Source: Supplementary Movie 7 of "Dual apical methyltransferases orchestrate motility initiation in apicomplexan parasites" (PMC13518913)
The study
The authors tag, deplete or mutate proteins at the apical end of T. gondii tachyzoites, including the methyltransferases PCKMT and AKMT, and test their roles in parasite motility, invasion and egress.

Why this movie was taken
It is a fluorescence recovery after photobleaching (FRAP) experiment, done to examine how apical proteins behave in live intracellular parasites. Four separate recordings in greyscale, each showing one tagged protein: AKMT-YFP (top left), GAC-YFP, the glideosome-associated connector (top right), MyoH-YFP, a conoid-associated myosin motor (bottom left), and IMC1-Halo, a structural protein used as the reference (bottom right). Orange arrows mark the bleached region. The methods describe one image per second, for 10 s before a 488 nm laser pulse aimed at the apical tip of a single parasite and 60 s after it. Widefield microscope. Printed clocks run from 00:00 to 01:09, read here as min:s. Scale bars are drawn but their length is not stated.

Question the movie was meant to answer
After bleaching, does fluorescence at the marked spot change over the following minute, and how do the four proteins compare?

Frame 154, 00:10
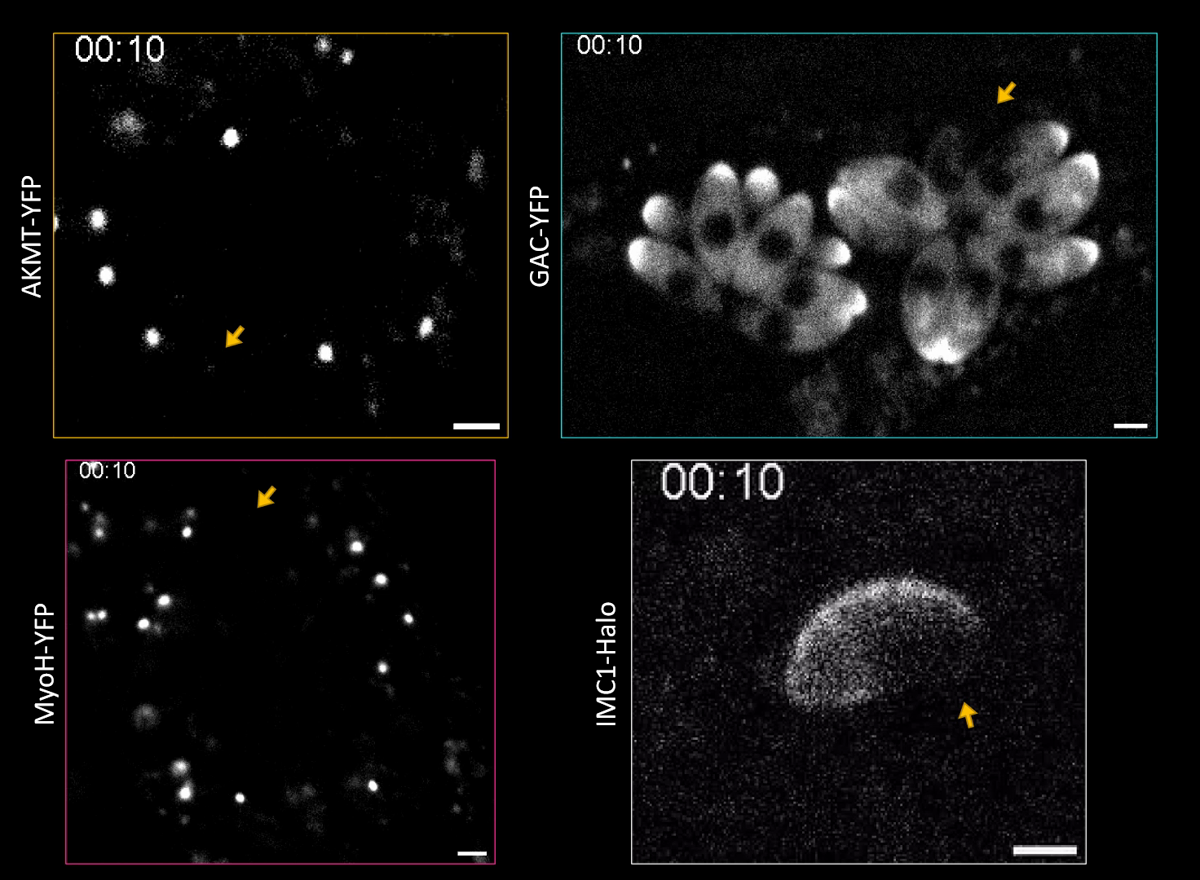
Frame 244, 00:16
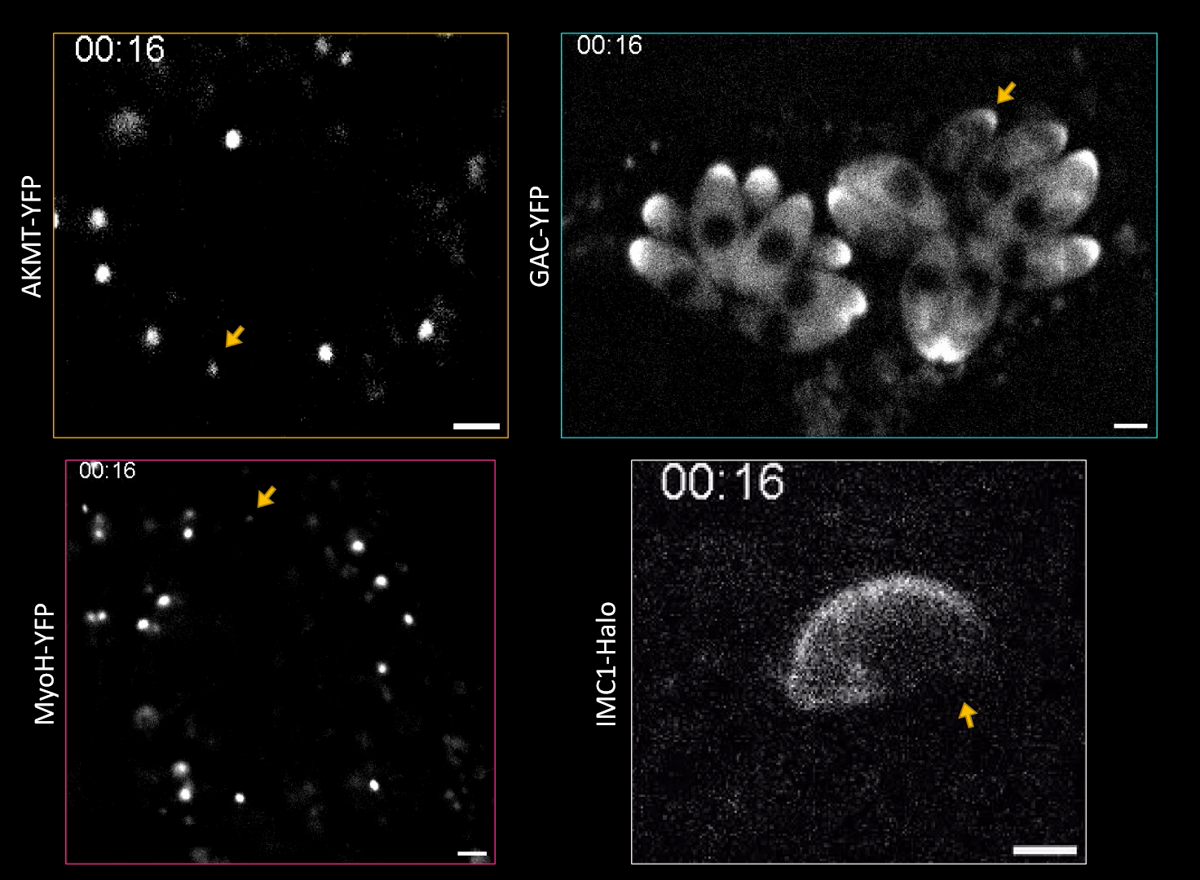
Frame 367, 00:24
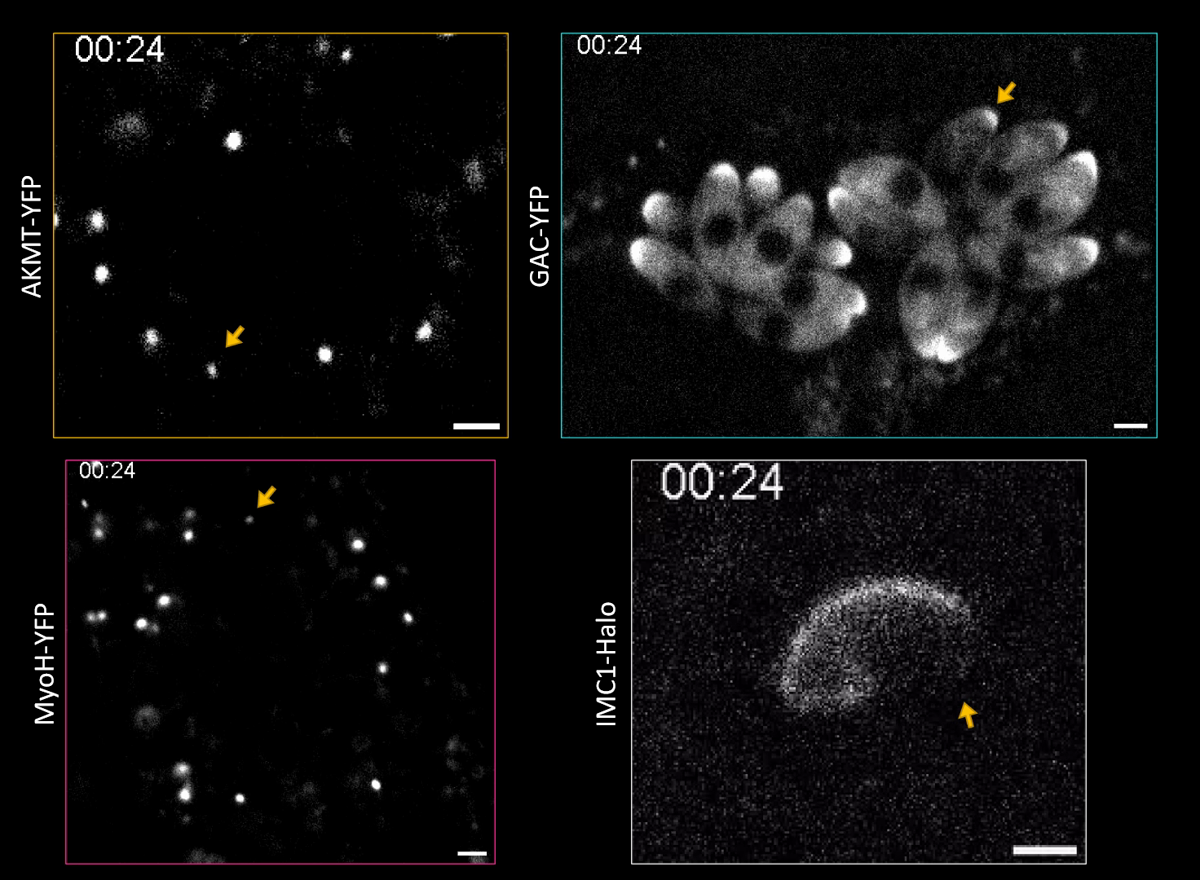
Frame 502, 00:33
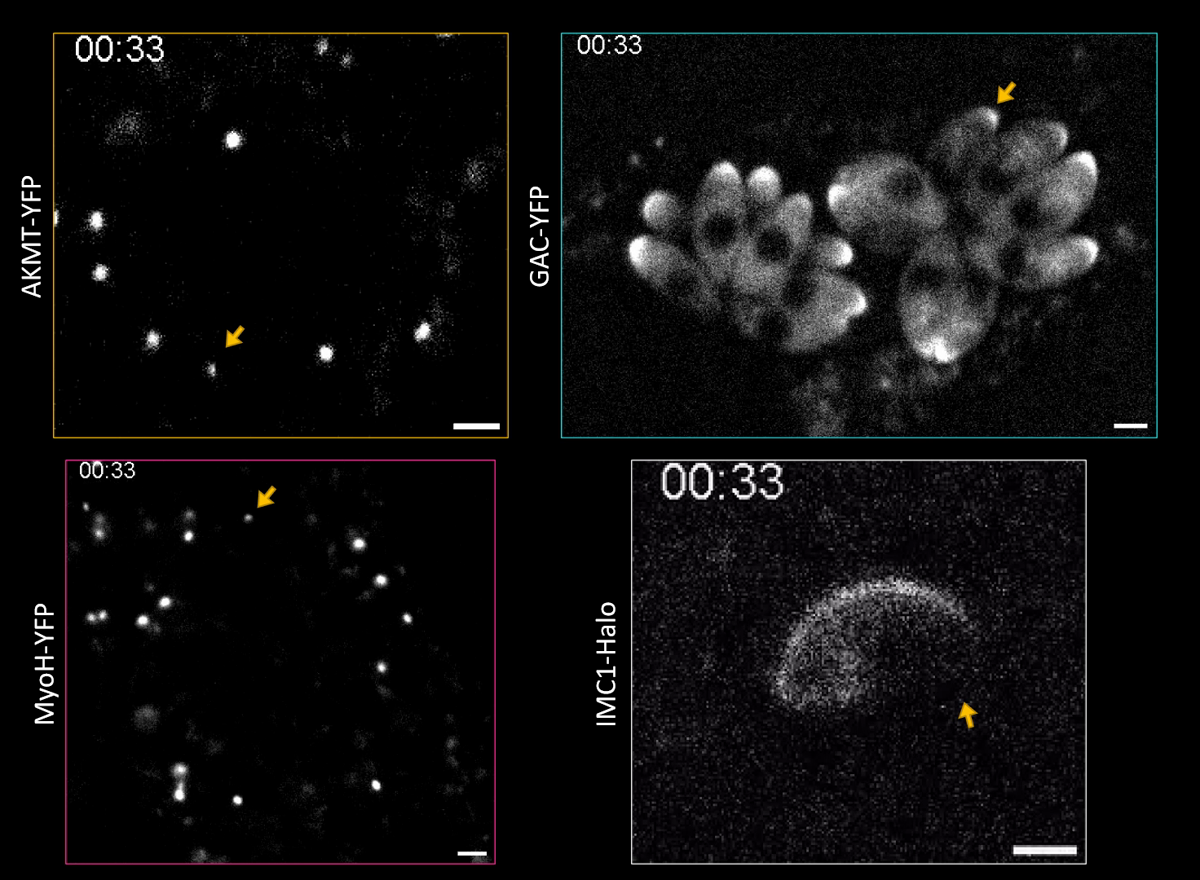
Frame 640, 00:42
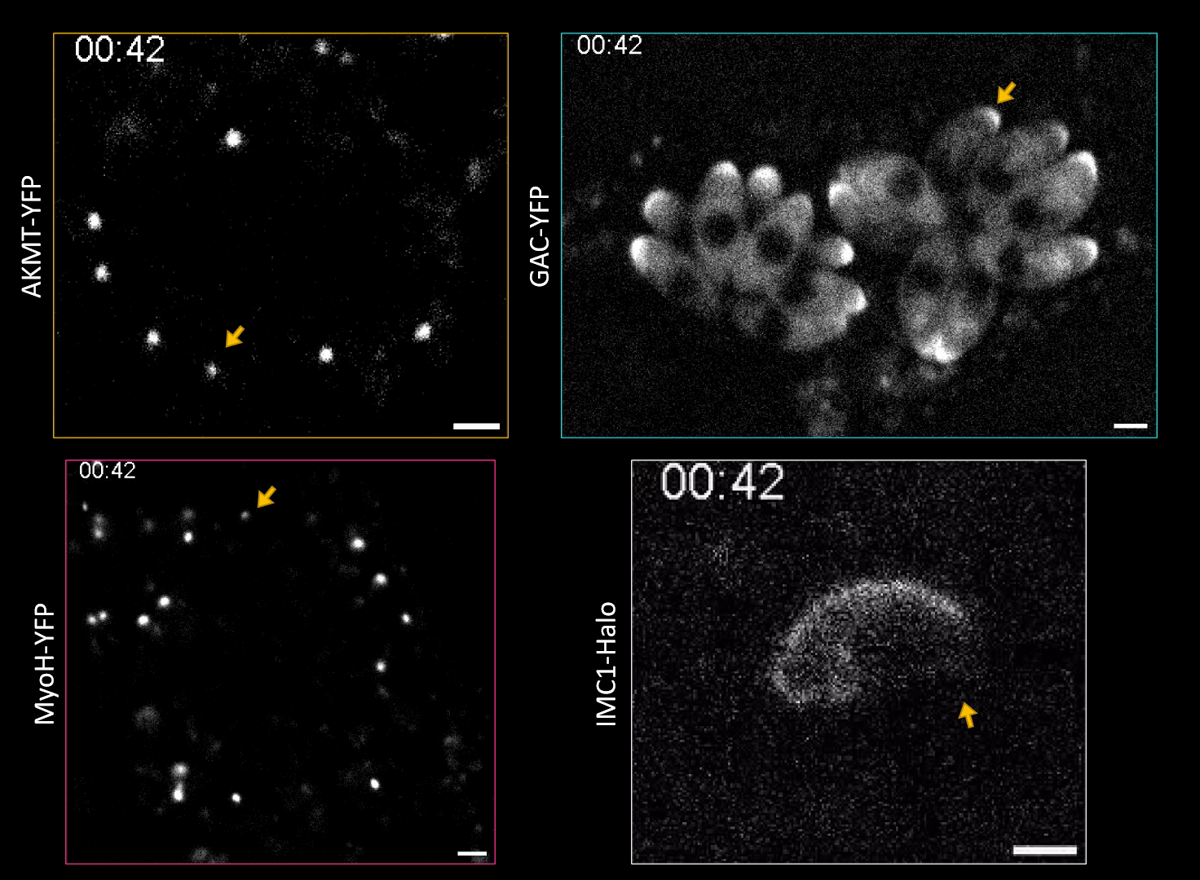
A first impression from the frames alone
A conoid-anchored motor partly returns to the tip within about 20 s. Seen in frames: the spot is dark at 0:10, shows a speck that grows to about 7% by 0:16, reaches nearly 20% by 0:24 and about 25% by 0:33, and then holds. Unbleached tips do not brighten meanwhile, which argues against refocusing. Established knowledge: much MyoH is tightly bound to the cytoskeleton. Inference: a fraction of the motor is replaceable in resting intracellular parasites, perhaps from a cytoplasmic pool too dilute to display. That would let the parasite adjust its apical motor load without building a new conoid. Reversible YFP darkening is the main alternative.

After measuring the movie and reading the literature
One bleached parasite motor spot partly brightens again
In one Toxoplasma tip, about a quarter to a third of the glow of the motor protein MyoH came back within about half a minute of laser bleaching, which could mean that some motor molecules are replaced or that the fluorescent tag itself recovered.

MyoH is the myosin at the conoid that starts Toxoplasma movement. If it is bolted to the conoid, a bleached tip should stay dark; if molecules come and go, it should refill. The test that would separate refilling from a recovering fluorophore, the same bleach in fixed MyoH-YFP parasites or in MyoH-Halo, is absent and cannot be run here. Everything rests on 1 of 1 targeted tips.

The first reader's observation holds for that tip. It goes from saturated to black at 0:10, then brightens smoothly in the same place: 6% of its earlier raw signal by 0:16, about 17% by 0:24 and 22-23% from 0:28 onward. None of 13 unbleached tips shows a sustained rise; two rise briefly, one of them a dim, noisy spot. After correction for fading, the target stands at 0.25-0.29 around 0:30 and 0.32-0.36 in the last 15 s, whichever of the ten main references is used. So the plateau is flat only in the raw signal. The percentages are soft because the spot was saturated and black is clipped; integrated light gives as little as 0.17.

What the return means is undecided. Exchange of a minority pool is the leading explanation, at about 50%. It fits fractionation, in which a large portion but not all of MyoH is insoluble, and the return exceeds the 6.5-16% false recovery of an immobile GFP-histone, though the lowest estimate barely does. Reversible YFP darkening is close behind, at about 40%. The stable reference, IMC1, carries a Halo dye; a Halo dye lacked this artefact in another study, so it cannot exclude it for YFP. AKMT-YFP, which the paper treats as exchanging, reaches a similar raw plateau (0.31 against 0.29), and the two separate mainly after fading correction. Three internal substitutes for the missing control gave no decision; one, a fully bleached neighbour that regains less in raw signal, depends on the unknown black level.

That the parasite adjusts its motor load this way is untested.

The paper lists MyoH-YFP in its FRAP Methods and movie title, but its text reports recovery only for GAC, AKMT and IMC1. Supplements and reviewers do not discuss MyoH recovery. Fig. 6g could not be opened and may plot it. Apical exchange in resting parasites is already the paper's conclusion for AKMT and GAC, so at most this is one more protein of the same kind, from one tip.

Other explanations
1. Reversible YFP darkening as the main cause, about 40%. FOR: no YFP control; AKMT-YFP reaches a similar raw plateau (0.31±0.03, tau 4.9 s); the ten MyoH references fade faster at first (1.0, then 0.8, 0.4 and 0.26% per s), as photoswitching predicts. AGAINST: the double exponential barely beats a single one (0.0122 vs 0.0152), and the four least saturated references lack the pattern (0.38, then 1.13% per s); amount and duration are large compared with GFP, but I found no open YFP figure.
2. Focus or movement, about 5%: the return is smooth and in place, with 0 of 13 tips showing a sustained rise.
3. Display scaling or background rise, about 3%: the same references fade.
4. New synthesis, about 2%: too fast (established knowledge on YFP maturation); whole-vacuole bleaching of GFP gave no recovery in 3 min elsewhere.

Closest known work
NEAREST: PMC13518913 (opened, the source). AKMT and GAC exchange at the apical end of resting parasites; MyoH was filmed alongside. Left as new: only a value for MyoH, and only if Fig. 6g does not plot it.
PMC4711953 (opened): a large portion of MyoH is insoluble and stays on the conoid after deoxycholate; no FRAP in the passages returned.
PMC4169462 (opened): GFP photoswitching gives 6.5-16% false recovery; Halo-TMR almost none. Different fluorophore and organism.
PMC6372287 (opened): FRAP of free GFP between sister Toxoplasma parasites. Different molecule.
Johnson et al. 2007, MyoA complex (PMC1949363): not openable; known here only from its title as cited in PMC8265671 (opened).
PMC3164638 (AKMT), PMC10125020 (GAC): opened, no FRAP match.

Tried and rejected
Neighbour tip, fully bleached: raw regain only 0.06-0.11, below the target's 0.25-0.31, which would speak against one shared YFP property; but with clipping allowed for it is 0.03-0.27 and overlaps the target, and matched pixels return similarly (0.12-0.15 target skirt, 0.07-0.13 neighbour). Undecided.
Partly bleached tips: regained 0.21-0.85 and 0.30-0.44 of their loss. Too noisy, one saturated. Undecided.
Shape of reference fading: ten references lean towards photoswitching, the four least saturated do not. Undecided.
AKMT in the same movie: raw plateau like MyoH's; corrected 0.63 by the end, against 0.30-0.34 for MyoH. The difference rests mostly on fading correction.
My earlier statement that no unbleached tip brightens was too wide: 2 of 13 rise briefly in 3-frame averages.
The frame sheet in a check used a wrong crop and was not used. Fits in a check let the drawn arrow into the box; not used for numbers.

